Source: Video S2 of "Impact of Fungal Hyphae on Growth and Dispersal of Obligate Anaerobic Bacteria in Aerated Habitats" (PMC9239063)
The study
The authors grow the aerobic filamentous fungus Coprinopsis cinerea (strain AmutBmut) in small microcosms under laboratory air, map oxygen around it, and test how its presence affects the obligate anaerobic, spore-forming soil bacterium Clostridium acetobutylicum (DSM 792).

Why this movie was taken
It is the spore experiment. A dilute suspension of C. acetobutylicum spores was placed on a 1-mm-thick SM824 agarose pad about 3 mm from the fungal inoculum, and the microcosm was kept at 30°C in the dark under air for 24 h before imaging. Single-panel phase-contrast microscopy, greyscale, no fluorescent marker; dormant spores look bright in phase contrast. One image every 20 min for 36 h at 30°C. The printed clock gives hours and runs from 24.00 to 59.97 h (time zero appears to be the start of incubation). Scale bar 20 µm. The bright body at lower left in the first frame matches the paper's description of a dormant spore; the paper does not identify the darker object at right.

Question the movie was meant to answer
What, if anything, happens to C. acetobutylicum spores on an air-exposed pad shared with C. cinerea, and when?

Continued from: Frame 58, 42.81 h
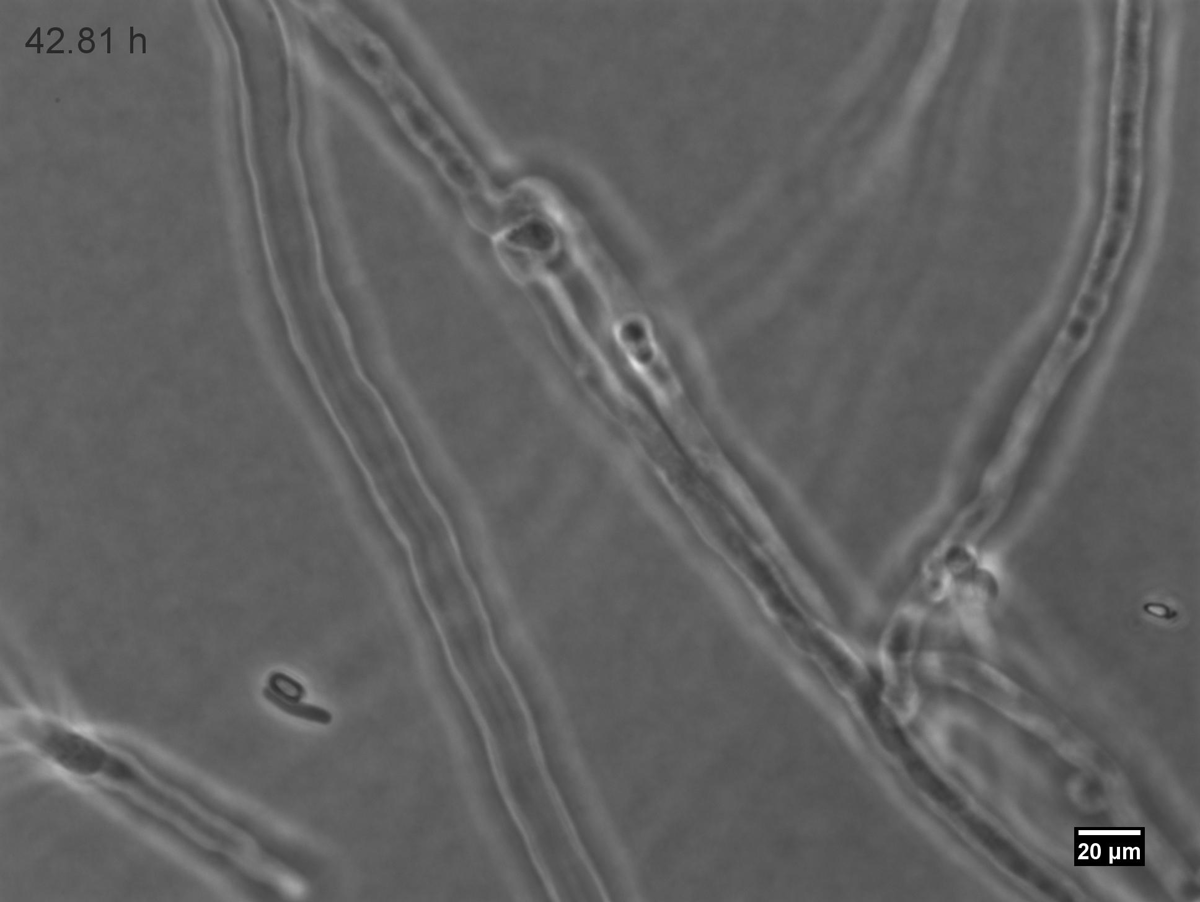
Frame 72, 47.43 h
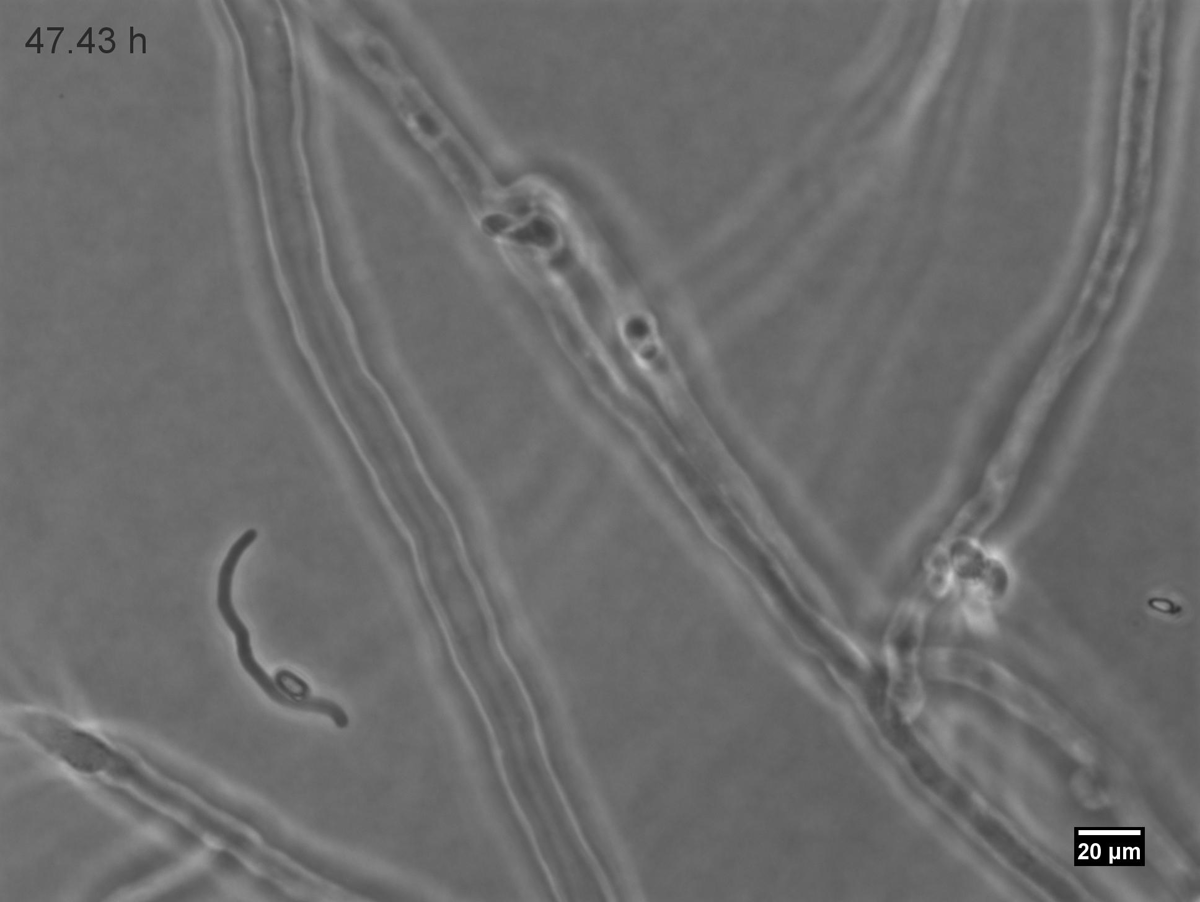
The *Clostridium* cell moves from slow elongation into fast, sustained growth. By the bar it lengthens from about 24 to 38 µm by 45.8 h, a doubling time of about 5 h, then reaches about 85 µm by 47.4 h. The last hour of that implies a length doubling in roughly 1.2 h, a rate that does not depend on the doubtful scale bar. The speeding up is progressive and continues the gradual gain of the preceding hours, so there is no sharp release from a standstill. The pale shell lies beside the filament, which extends mostly past it on the side away from the first emerged end, perhaps because contact with the shell restrains the rest. Its bends may mark septa between chained daughter cells or buckling of one long cell; no separation is visible.

The earlier restraint was therefore reversible and not lethal damage. Oxygen near the cell has probably fallen, step by step, low enough for full fermentation and biosynthesis: the adjacent hypha extended out of view by 43.5 h, and more hyphae now cross nearby. Fungal nutrients or slow repair could contribute, and the movie has no fungus-free control. The second object remains pale-centred, with no outgrowth.

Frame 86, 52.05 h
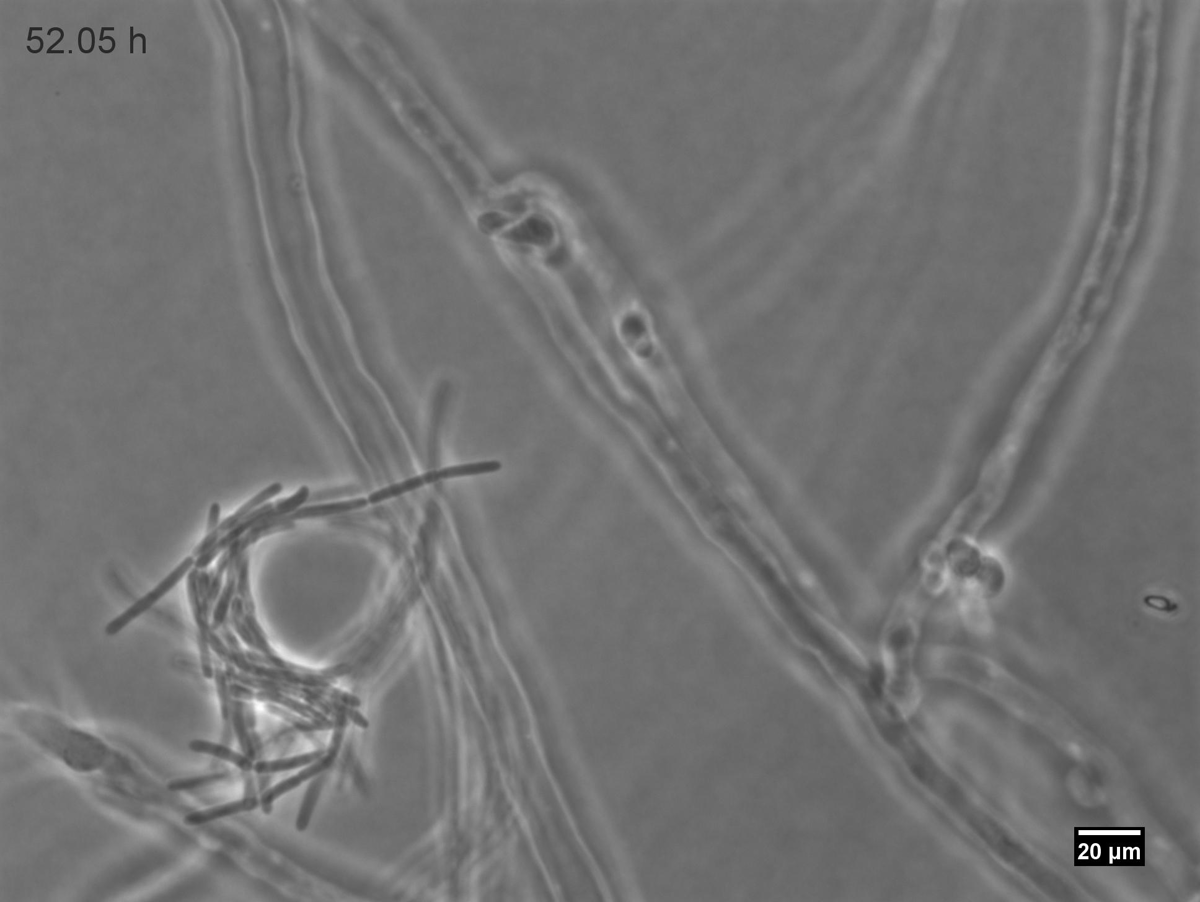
The *Clostridium* filament becomes a dividing microcolony, so this anaerobe is now reproducing under laboratory air. Until about 49 h its visible length still doubles roughly hourly, as both ends curl and one reaches the hypha. A separation shows beside the spore shell by 49.1 h, and by 49.7 h jointed rods overlap near the old mid-filament bend. That bend was therefore probably a septum between chained daughters, although buckling may have shaped it too. Continued elongation against tethered neighbours then probably folds the chains into stacks that bury the shell; splayed rods need not be swimming.

Blurred strands, probably bacterial chains in another plane, fan out alongside the hypha. Its liquid film may guide them, but growth and motility cannot be separated at 20-min intervals.

Sustained division strengthens the case for locally low oxygen. The hyphae nearby barely change, so continued respiration may suffice; in other work, *C. acetobutylicum* also scavenges some oxygen itself. The second object still shows no outgrowth.

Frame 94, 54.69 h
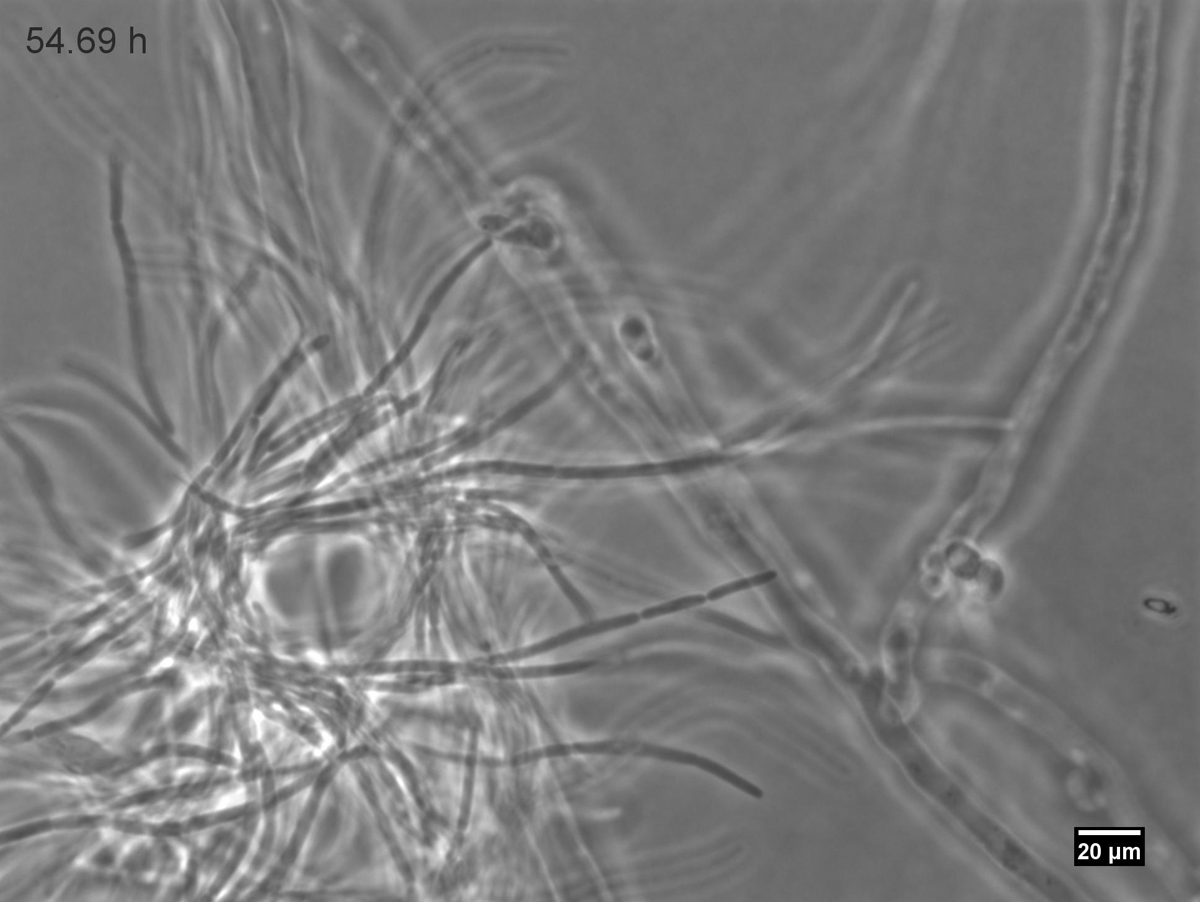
The *Clostridium* microcolony is expanding into a dense, layered mass of radiating chains, so division is continuing vigorously under laboratory air. Daughter cells probably divide without fully separating, so elongation all along a chain drives its end outward. The longest chain's visible end, still joined to the colony, advances about 125 µm by the bar before 53.4 h, then about 35 µm by 54.7 h as it reaches the third hypha. Drag, buckling or a loss of focus could account for the slowing; growth need not have declined. Its forked end is probably overlapping chains, since these rods do not branch.

Chains follow the first hypha in both directions, but many now cross hyphae or spread over bare agar. Hyphal guidance is therefore at most partial. Out-of-focus layers and a strand spanning the colony's central gap show growth in several planes.

Continued proliferation fits locally low oxygen; the bacterial mass may now help scavenge it. Outward-pushed chain ends cannot map that zone's edge. The hyphae hold their shape, and the second object shows no outgrowth.

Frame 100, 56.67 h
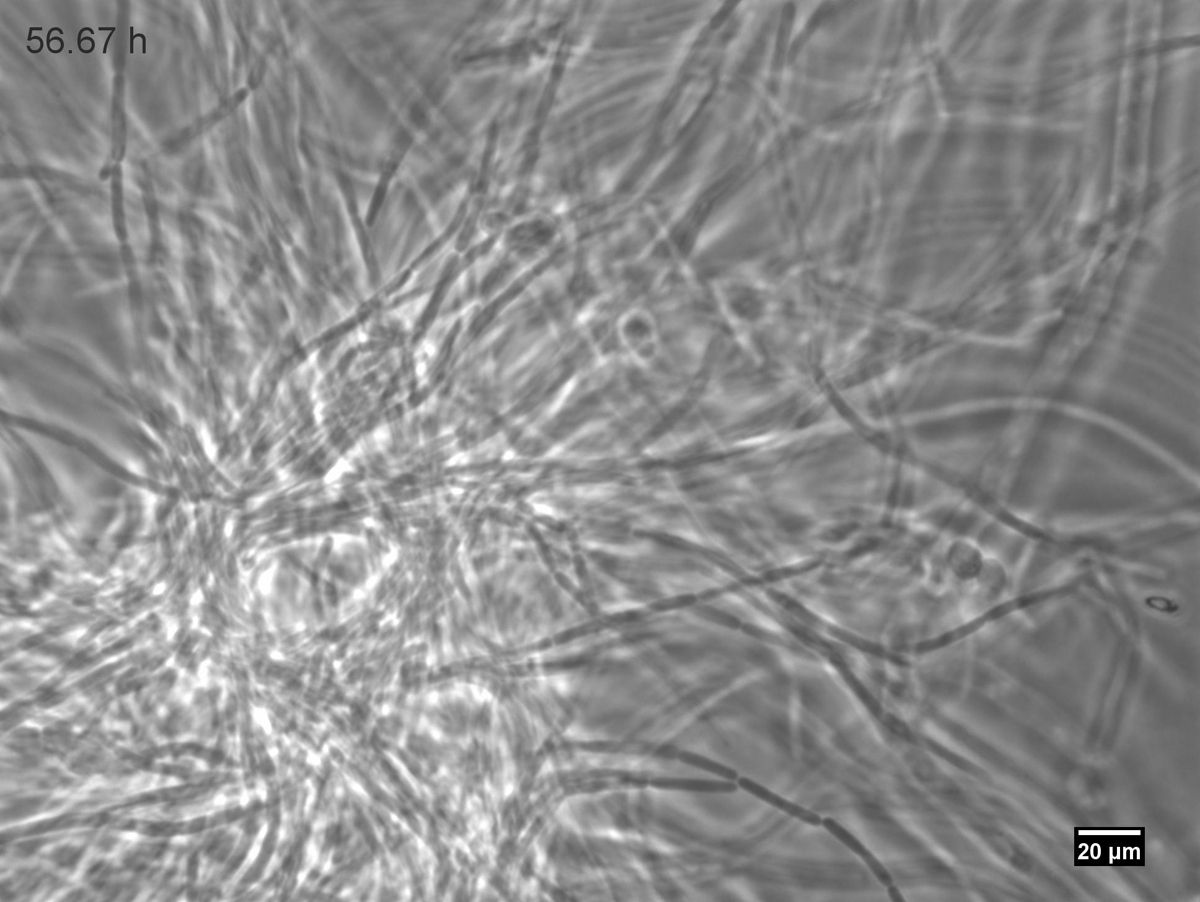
The *Clostridium* microcolony is turning into a mat that spreads past the hyphae and thickens in depth, so reproduction remains vigorous under laboratory air. The chain that had reached the third hypha crosses it and advances about 55 µm by the bar by 55.0 h, so its earlier slowing was not lasting growth decline. Another chain stops advancing near the rounded fungal outgrowths by about 55.7 h, probably obstructed or tangled there.

By 56.7 h, a long chain makes sharp bends beyond the first hypha. Continued elongation against drag probably buckles it at joints between still-attached daughters, while side-by-side rods form ladder-like stacks within the colony. Rods also cross the central gap as overlying layers increasingly obscure it.

Low oxygen probably persists over a wider area, with fungal respiration and perhaps bacterial scavenging maintaining it. The hyphae become hard to trace beneath the bacteria, but hidden outlines do not show lysis. The second object still shows no outgrowth.

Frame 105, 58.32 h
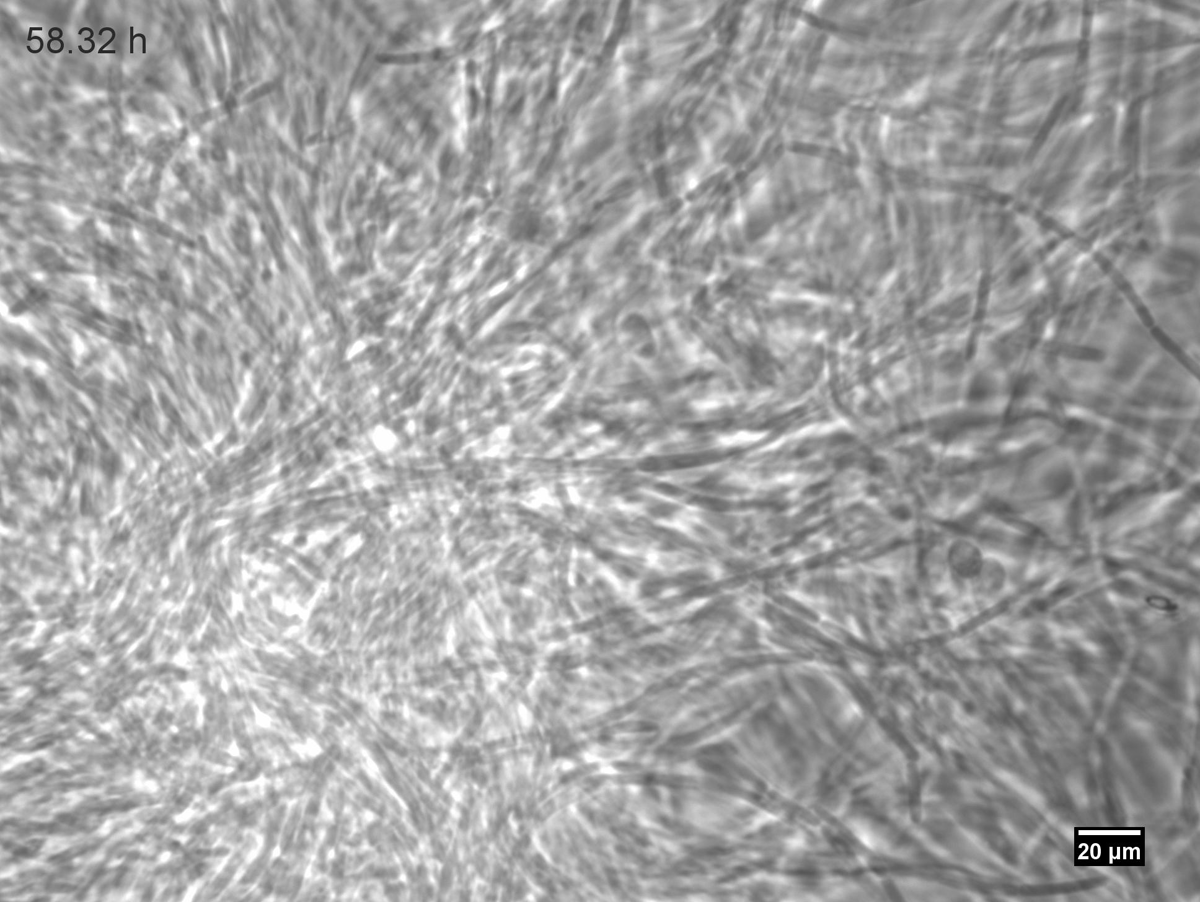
The *Clostridium* mat is closing over the remaining open agar while its leading chains keep lengthening, so this anaerobe is still proliferating under laboratory air. The bare patch beyond the first hypha shrinks progressively until by 58.3 h only a small remnant is left, crossed by cells in other planes, and packed rods largely cover the colony's central gap. As rods elongate in crowded space, neighbours probably press one another into parallel patches and push some cells into overlying layers. One chain near the third hypha advances about 50 µm by the bar per 20 min, so expansion at the margin has not slowed; elongation along its length, pushing from behind or swimming could each contribute.

The fungus's rounded outgrowths keep their shape, giving no sign of lysis. With denser bacteria, scavenging may add to fungal respiration in keeping oxygen low, but their shares remain unmeasured. A very bright spot beside the first hypha may be a gap between cells; it does not establish new sporulation. The second object still shows no outgrowth.

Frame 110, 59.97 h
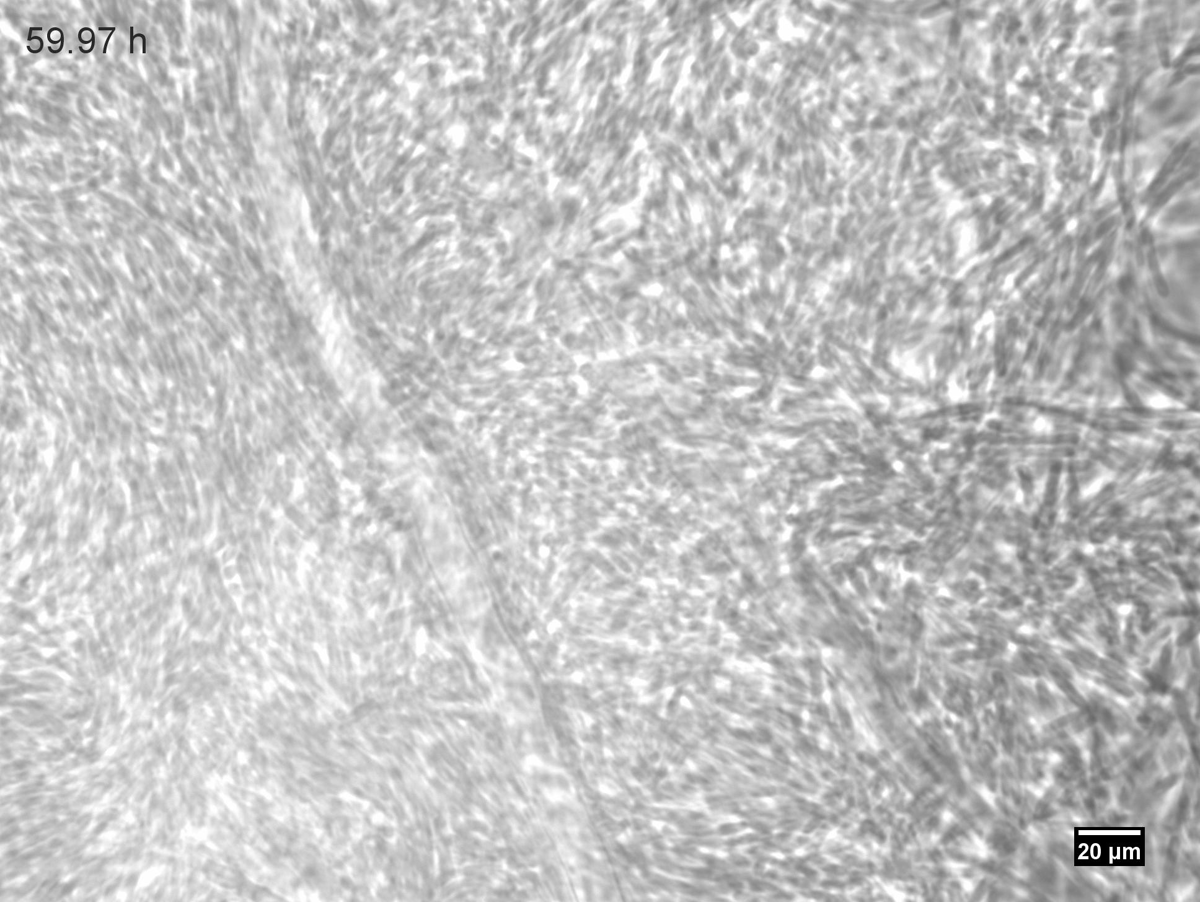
The *Clostridium* mat becomes almost confluent and multilayered, so proliferation continues to the end of the movie under laboratory air. A chain near the third hypha advances about 20 to 30 µm by the bar per 20 min and crosses another chain by 59.0 h; afterward, packed rods bury most separate chains, leaving open ground mainly at the far margin. The finer grain probably reflects overlapping or tilted cells as well as division; bright specks cannot establish sporulation.

From about 59.0 h, a pale band appears in pieces and becomes continuous across the colony by 59.6 h. It follows the course of the first hypha closely, so it is probably that hypha, or the track it leaves by displacing or thinning the bacteria around it, and less likely a chance fold between crowded sheets. Straight strands still visible near the margin look like bundled bacterial chains, since one long chain had already crossed the third hypha along this path and jointed rods show there. Fungal health is hidden.

One spore lineage thus germinated by 31 h, scarcely grew for about 3 h, lengthened slowly but ever faster, reached roughly hourly doubling after 46 h, then filled the field. Fungal oxygen removal, perhaps joined by bacterial scavenging, is the likely enabling condition, but this movie lacks oxygen measurements and a fungus-free control. The second object disappears under the mat, unidentified.

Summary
*Coprinopsis* hyphae need oxygen and probably consume it faster than air resupplies it; *Clostridium* needs that oxygen gone to grow, though its spores survive exposure. The spore stays phase-bright until 30.60 h and loses its bright core in the 20 min in which the first hypha arrives. It puts out a phase-dark rod by 31.26 h. The rod barely lengthens until about 34 h, then grows slowly while more hyphae arrive and branch: about 20% longer by 38.2 h, another 40% by 42.8 h, as its shell comes to look empty. Growth keeps accelerating, with doubling times of roughly 18, 10 and 5 h and then about 1 h after 46 h. Tethered daughters form chains by about 49–50 h, a radiating microcolony by 54.69 h and an almost confluent mat by 59.97 h, probably mostly from this spore, though cells from outside the field could contribute. The late pale band follows the first hypha's course, so it is probably that hypha or its track. Spore, rods and hyphae all look about fivefold too large beside the study's swimming movie and known spore widths, so absolute distances and speeds should probably be divided by about five.

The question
The visible spore germinates and grows out by 31.26 h, pauses for about 3 h, elongates slowly until about 46 h, then grows fast and fills nearly the whole field by 59.97 h under laboratory air. The movie answers what happened and when clearly, for one spore: compare 24.00 (dormant), 31.26 (outgrown), 42.81 (slowly elongating), 54.69 (microcolony) and 59.97 h (mat). Why it happened is answered only partly. Growth beside hyphae fits fungal oxygen removal, and the study's oxygen-optode movie shows air-saturated medium around a *C. cinerea* inoculum falling to near the bottom of its scale within about 7 min. But oxygen is not measured in these frames, there is no fungus-free control, and the order of hyphal arrival and core darkening is hidden within one 20-min interval. Fungal nutrients or slow repair remain possible contributors.

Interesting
1. Outgrowth and fast growth are separated by about 15 h, yet the cell does not stand still: its growth rate climbs steadily, as a slow fall in oxygen or gradual repair would produce. The acceleration is fairly certain, its cause is not. Test: many spores under controlled oxygen steps and ramps, with and without added nutrients or fungal exudate, alongside an oxygen sensor.

2. Expansion stays vigorous although visible hyphae add little after about 47 h. The colony may increasingly protect itself by scavenging oxygen. This is speculative. Test: stop fungal respiration at different colony sizes while mapping oxygen, and compare mutants lacking flavodiiron proteins or reverse rubrerythrins.

3. The first hypha, already looking largely vacuolated at 42.81 h, leaves a pale track through the final mat. Its structure probably persists, thinning or displacing the bacteria over it, but whether it lives amid probable clostridial acids and solvents is unknown. I am fairly sure of the alignment, unsure of viability. Test: metabolic stains, three-dimensional imaging and local pH measurements.

